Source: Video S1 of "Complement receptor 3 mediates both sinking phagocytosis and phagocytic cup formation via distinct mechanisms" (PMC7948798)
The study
The authors isolate resident macrophages from the peritoneal cavity of wild-type or knockout mice, keep them overnight on fibronectin-coated channel slides, present them with human red blood cells coated (opsonized) with antibody and/or complement, and use live 3D imaging to study how Fcγ receptors and complement receptors handle such particles.

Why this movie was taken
It is part of the basic description of the wild-type response to a target coated with IgG only, which Fcγ receptors recognise. The macrophage is wild type, labelled green at its surface with Alexa Fluor 488 anti-F4/80 antibody. The red blood cell, coated with mouse anti-human CD235a IgG, has its plasma membrane stained red with CellMask Orange. Single panel: a 3D reconstruction seen obliquely on a grid, made from 17 two-channel spinning disk confocal z-stacks, one every 15 s (about 4 min in all), at 37 °C. No clock is printed. The grid unit is printed at lower right but is hard to read (possibly 6.93 or 8.93 µm).

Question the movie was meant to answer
What, if anything, does a normal macrophage do with an IgG-coated red blood cell, how does its surface behave, and over what time?

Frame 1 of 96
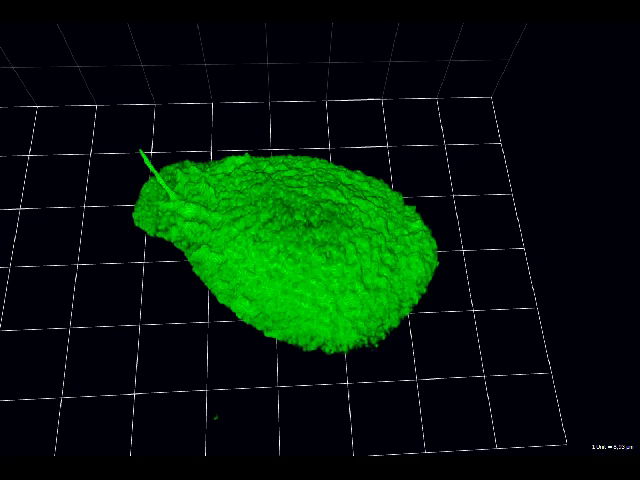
A resident peritoneal macrophage clears antibody-tagged particles, and this one has not yet met its target. The wild-type cell is outlined by anti-F4/80 on its plasma membrane, and after a night on fibronectin it sits well spread, presumably held by integrins: a low dome over the cell body thins toward the margins and narrows into a lobe at one end. It spans about four to five grid units, probably 30 to 40 µm. Its surface is finely wrinkled, consistent with membrane ruffles and folds that could supply spare area. From the narrow lobe one slender, straight process, probably an actin-based filopodium, rises free of the cell. In other macrophages such processes can touch and capture particles, but here it holds nothing.

The partner, a CellMask-stained human red cell coated with IgG against CD235a, is not in view. When IgG clusters Fcγ receptors, Src-family kinases and Syk are known to drive actin assembly, and the membrane may then advance around the particle, receptor by receptor. The experiment asks whether this cell binds, engulfs or ignores such a target, what its surface does, and how quickly. For now there is no cup or other visible sign of phagocytosis; this is the pre-contact baseline.

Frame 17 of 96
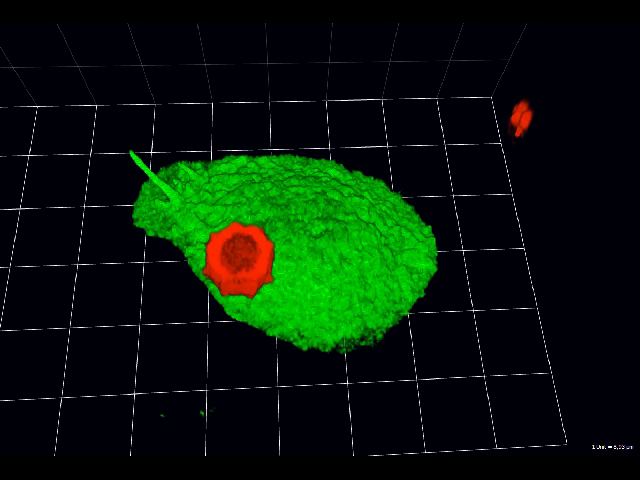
The target is arriving: a single IgG-coated red cell now hangs over the macrophage's sloping flank, beside the narrow lobe. It was absent in one z-stack and in place in the next, so it entered the imaged volume within about 15 s, most likely by sinking through the medium. The filopodium only swings slightly and does not touch it, so this process did not capture it. CellMask outlines a body about one grid unit wide with blunt knobs around its rim, a mildly crenated (echinocyte-like) red cell, probably shaped by handling or staining before contact. The flat, bright ring around its dark hollow is probably its membrane shell cut open by the top of the imaged volume, not a biconcave dimple, so the cell still stands high.

Contact is therefore not shown. If the membranes touch, Fcγ receptors beneath it could be starting to bind its IgG, but this oblique view cannot tell. No F4/80-labelled membrane rises around the rim, so there is no visible cup, and the macrophage keeps its spread shape. More CellMask-stained material, probably another red cell, lies far off and out of reach.

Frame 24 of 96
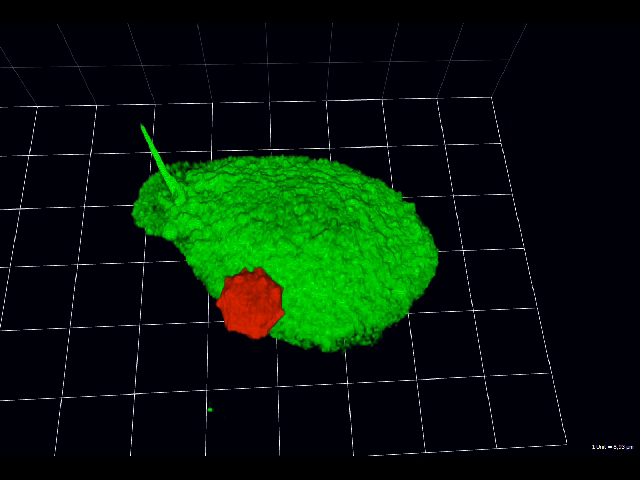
The red cell has now probably settled onto the macrophage's flank near its thin margin, giving Fcγ receptors their first good chance to bind the IgG coat. It shifts by about half its own width between two successive z-stacks, reaching this place about 45 s into the movie, then moves only about a tenth of its width over the next 15 s. This abrupt stop suggests a sinking particle meeting a surface, held by receptors or merely resting there. It now lies wholly inside the imaged volume and shows a closed, knobbly face, still echinocyte-like. Its lower edge toward the cell body already looks straight, probably where it rests against the flank.

The macrophage has not visibly responded: no F4/80-labelled membrane climbs the rim. Fcγ receptor clustering and Syk signalling may be starting beneath the particle, hidden from this view. Meanwhile the long process swings more upright and a shorter one behind it is lost from view, far from the contact, so this is probably ordinary surface activity.

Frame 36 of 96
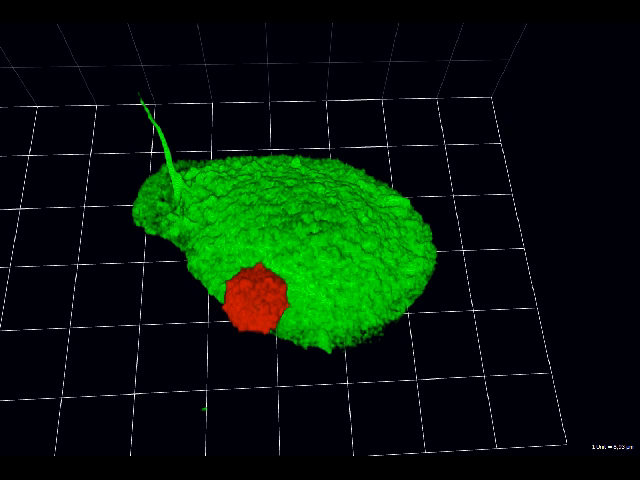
The red cell now stays on the macrophage's flank for about another 30 s, which favours attachment over loose resting, probably through Fcγ receptors binding its IgG. It shifts by only about a tenth of its width, inward along the flank, and its knobs rearrange, so it may be rolling or being tugged a little.

No phagocytic cup is visible. The red cell's outer lower side becomes straighter, but its straight edge toward the cell body was already there when it settled, so it probably marks where the particle rests and not a rising lip. F4/80-labelled membrane forms no collar and the face remains exposed. A small F4/80-labelled point pokes out from the thin margin a little over half a red-cell width away; it could be a minor ruffle near the contact or ordinary edge activity. Any receptor signalling and actin assembly would be hidden beneath the target.

Far from the contact, the long process reaches higher and bends, with a faint, thin tip. It is probably extending, though a changed tilt could contribute, and it plays no visible part in capture.

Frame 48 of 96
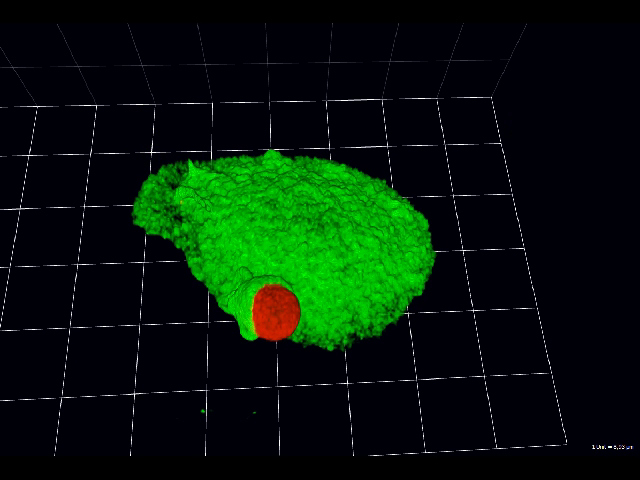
The macrophage has now begun to engulf the red cell, and a phagocytic cup is established roughly a minute after the particle settled. F4/80-labelled membrane first appears as a thin crescent on the side nearest the thin margin, then within about 15 s becomes a smooth sleeve over that flank and around the inner edge, leaving most of the red cell's face bare. The cup is lopsided, and the sleeve hugs its target. This fits Fcγ receptors engaging IgG step by step while actin polymerisation, presumably Syk-dependent, pushes the membrane forward.

The red cell loses its knobs and rounds up in the same z-stack in which the crescent appears, and shifts by about a fifth of its width away from the crescent. The timing suggests that the starting cup pulls or pushes on the soft cell, though tight adhesion or altered red cell volume could also smooth it; the movie cannot separate them.

The long process disappears between successive z-stacks, by retracting, collapsing or leaving the imaged volume, while the cell's overall spread is almost unchanged.

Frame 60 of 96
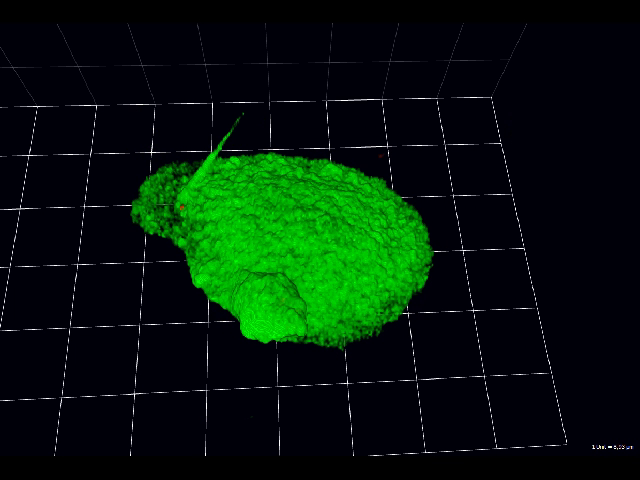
The macrophage has now wrapped the red cell almost completely on its visible side, turning the lopsided cup into a phagosome that is closed or nearly so. F4/80-labelled membrane sweeps from the flank by the thin margin and from the cell-body side, shrinking the bare face to a small rounded patch on the opposite side within about 15 s, then covering it by the next z-stack. Only a faint CellMask spot beside that last bare patch still shows, either through a thin cover or through a small remaining gap. This fits a zipper of Fcγ receptors following IgG around the particle. In other macrophages, PI3K signalling is needed to finish wrapping large targets by ending actin assembly in the cup (PMC4634337), and myosin contraction may help; either could be acting here. From settling to coverage takes about 90 to 105 s, but from the first crescent only about 45 s.

The target still bulges beneath smooth, tightly draped membrane, so it is wrapped but not yet drawn deep. Surface label cannot show whether the membrane has fused and pinched off.

The long process is back at the same base within 15 s, too fast for ordinary filopodial regrowth, so it had probably bent or escaped detection rather than retracted.

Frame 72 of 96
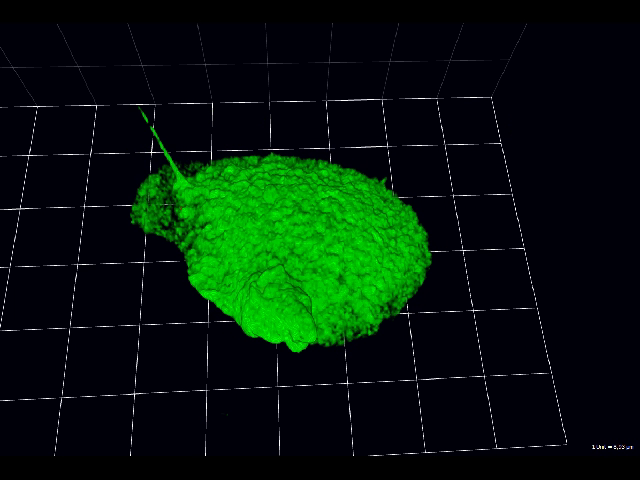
The macrophage appears to be drawing the wrapped red cell into its body, though the particle is not yet deep. Over about 30 s the steep, smooth dome over the target becomes lower and broader, and its side nearest the narrow lobe merges with the flank. This could be phagosome sinking, helped by myosin contraction or loss of actin around the closed cup, or squashing of the soft red cell. The last faint CellMask spot on the bulge is lost from view within about 15 s, so the cover is holding or thickening, but F4/80 cannot report membrane fusion.

The tightly draped membrane loosens into folds over the bulge, and a small knob pushes out beside it at the thin margin. Excess membrane left after closure, a small ruffle or a bleb could each produce this. The rest of the cell keeps its spread, so the response remains local.

The long process swivels across the narrow lobe with its base nearly fixed, which supports bending or pivoting over earlier retraction.

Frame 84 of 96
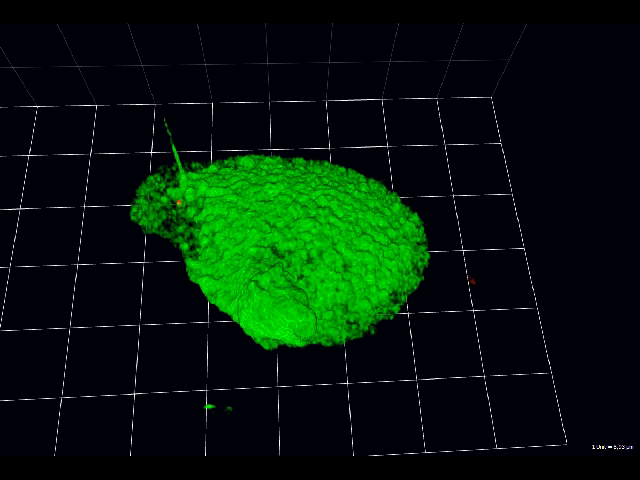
The macrophage keeps its wrapped red cell enclosed while the surface around it slowly relaxes; the fast phase is over. The bulge blends further into the flank on the narrow-lobe side over 30 s, but still stands out along its cell-body side, so inward movement is slight and the phagosome, if sealed, remains shallow. No CellMask signal reappears there, though F4/80 still cannot prove fission. The knob at the thin margin flattens within about 15 s, favouring a brief ruffle or bleb over a lasting fold.

Small gaps in F4/80 label open just inward of the bulge and persist. Membrane being drawn toward the phagosome could thin the label locally, but weak signal in the reconstruction could look the same.

A tiny CellMask speck stays at the base of the narrow lobe, perhaps a bound red-cell fragment or dye particle; its distance from the bulge gives no sign that it came from this target. The long process pivots more upright and looks shorter, its tip perhaps retracting or fading from detection.

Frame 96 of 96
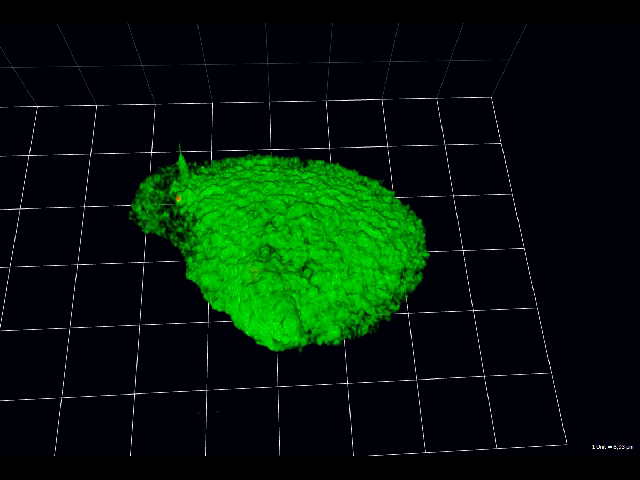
The macrophage continues to take in its wrapped red cell, and by the end the target is a low swelling on its flank. Over 30 s the F4/80-labelled cover loses its sharp inner outline and blends into the cell body, leaving mainly a crease on one side and a rounded end at the thin margin. The phagosome is probably sinking as actin around it disassembles, although flattening of the soft red cell would look similar.

A faint CellMask patch appears at the bulge's inner edge and grows slightly over two successive z-stacks. It lies next to the gaps in F4/80 label, away from the place where the cup closed last, which favours the red cell showing through a thinned or dim cover over a persistent closing pore. Transferred membrane or a small opening remains possible, so sealing is unproven.

The distant process shortens to a broad-based spike within 15 s and stays short, which favours partial retraction, or a tip lost from detection.

So this wild-type cell wraps an IgG-coated target about 90 to 105 s after it settles, using a local, close-fitting cup, then takes about as long again to smooth over it, while its overall spread falls by only a few per cent.

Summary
A resident peritoneal macrophage, well spread on fibronectin, takes in an IgG-coated red cell with a local cup of its own membrane. The knobbly red cell sinks into view at about 30 s and is in place on the flank by 45 to 60 s, probably held by Fcγ receptors binding IgG. For roughly 45 s the F4/80-labelled surface shows little response, while receptor clustering and Syk signalling may be starting out of sight. At about 105 s a thin crescent of membrane rises on one side and, in the same z-stack, the red cell rounds up. By 120 s a smooth, lopsided sleeve hugs the target. The membrane covers its visible side by about 150 s, as expected if actin assembly advances a receptor-by-receptor zipper. From about 165 to 240 s the steep bulge relaxes into a low swelling, through phagosome sinking, squashing of the soft red cell, or both. The cell's outline shrinks by only about 3%, drawing in slightly at the far margin, so the response is largely local. The long process swings and finally shortens without taking part.

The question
The wild-type macrophage engulfs the IgG-coated red cell, wrapping it about 90 to 105 s after it settles and about 45 s after the first crescent. Its surface rises around the target as a close-fitting, one-sided sleeve, instead of the target simply sinking in (frames 42 to 60). The cover then relaxes over at least another 90 s (frames 60 to 96). The movie answers clearly that the cell wraps its target and how its surface behaves, with timing good to about 15 s. It answers only partly whether uptake is complete: F4/80 cannot show membrane fission, and a faint CellMask patch shows at frames 90 to 96, beside gaps in the F4/80 label. In a companion wild-type movie (Video S6), CellMask also shows through visibly wrapped red cells, so a patch need not be an opening. This movie shows one cell and one target, without its own control. In the companion Syk-knockout movie (Video S7), IgG-coated red cells stay against macrophages for about 10 min without being wrapped, which supports Syk signalling behind the cup. Neither movie tests IgG itself with uncoated red cells.

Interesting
First, the red cell changes from a knobbly echinocyte to a smooth, rounded body in the same 15 s step in which the crescent appears (frames 36 to 47). Two other wild-type uptakes (Videos S2 and S6) also show smoothing at about cup onset, while red cells on one Syk-knockout macrophage stay knobbly for about 10 min. Contact alone therefore does not always round the target, and early cup forces are a good candidate; yet a red cell on another Syk-knockout macrophage is smooth without a cup, so strong adhesion or volume change remains possible. Red cells stiffened with fixative, red cells on IgG-binding glass, and actin inhibition would separate these.

Second, the cup starts on the side nearest the thin margin and closes last on the opposite side. Cups in Videos S2 and S6 also start on one side. Local actin supply or uneven contact and IgG could set this direction. I am fairly sure of the asymmetry, but the view hides the underside. Imaging LifeAct and labelled IgG across many landings would test it.

Third, F4/80 label on the narrow lobe, far from the cup, turns patchy: dark gaps fill about 2% of it at first, 8% at 120 s, 18% at 135 s and 35% at the end, while the label over the cell body does not dim. The fastest loss accompanies wrapping, so membrane might be drawn toward the phagosome, but a slow decline starts before the cup, and a thin process in the Syk-knockout movie also fades late without uptake. Bleaching or thinning is therefore not excluded. Membrane-tension probes and target-free cells imaged identically could tell.

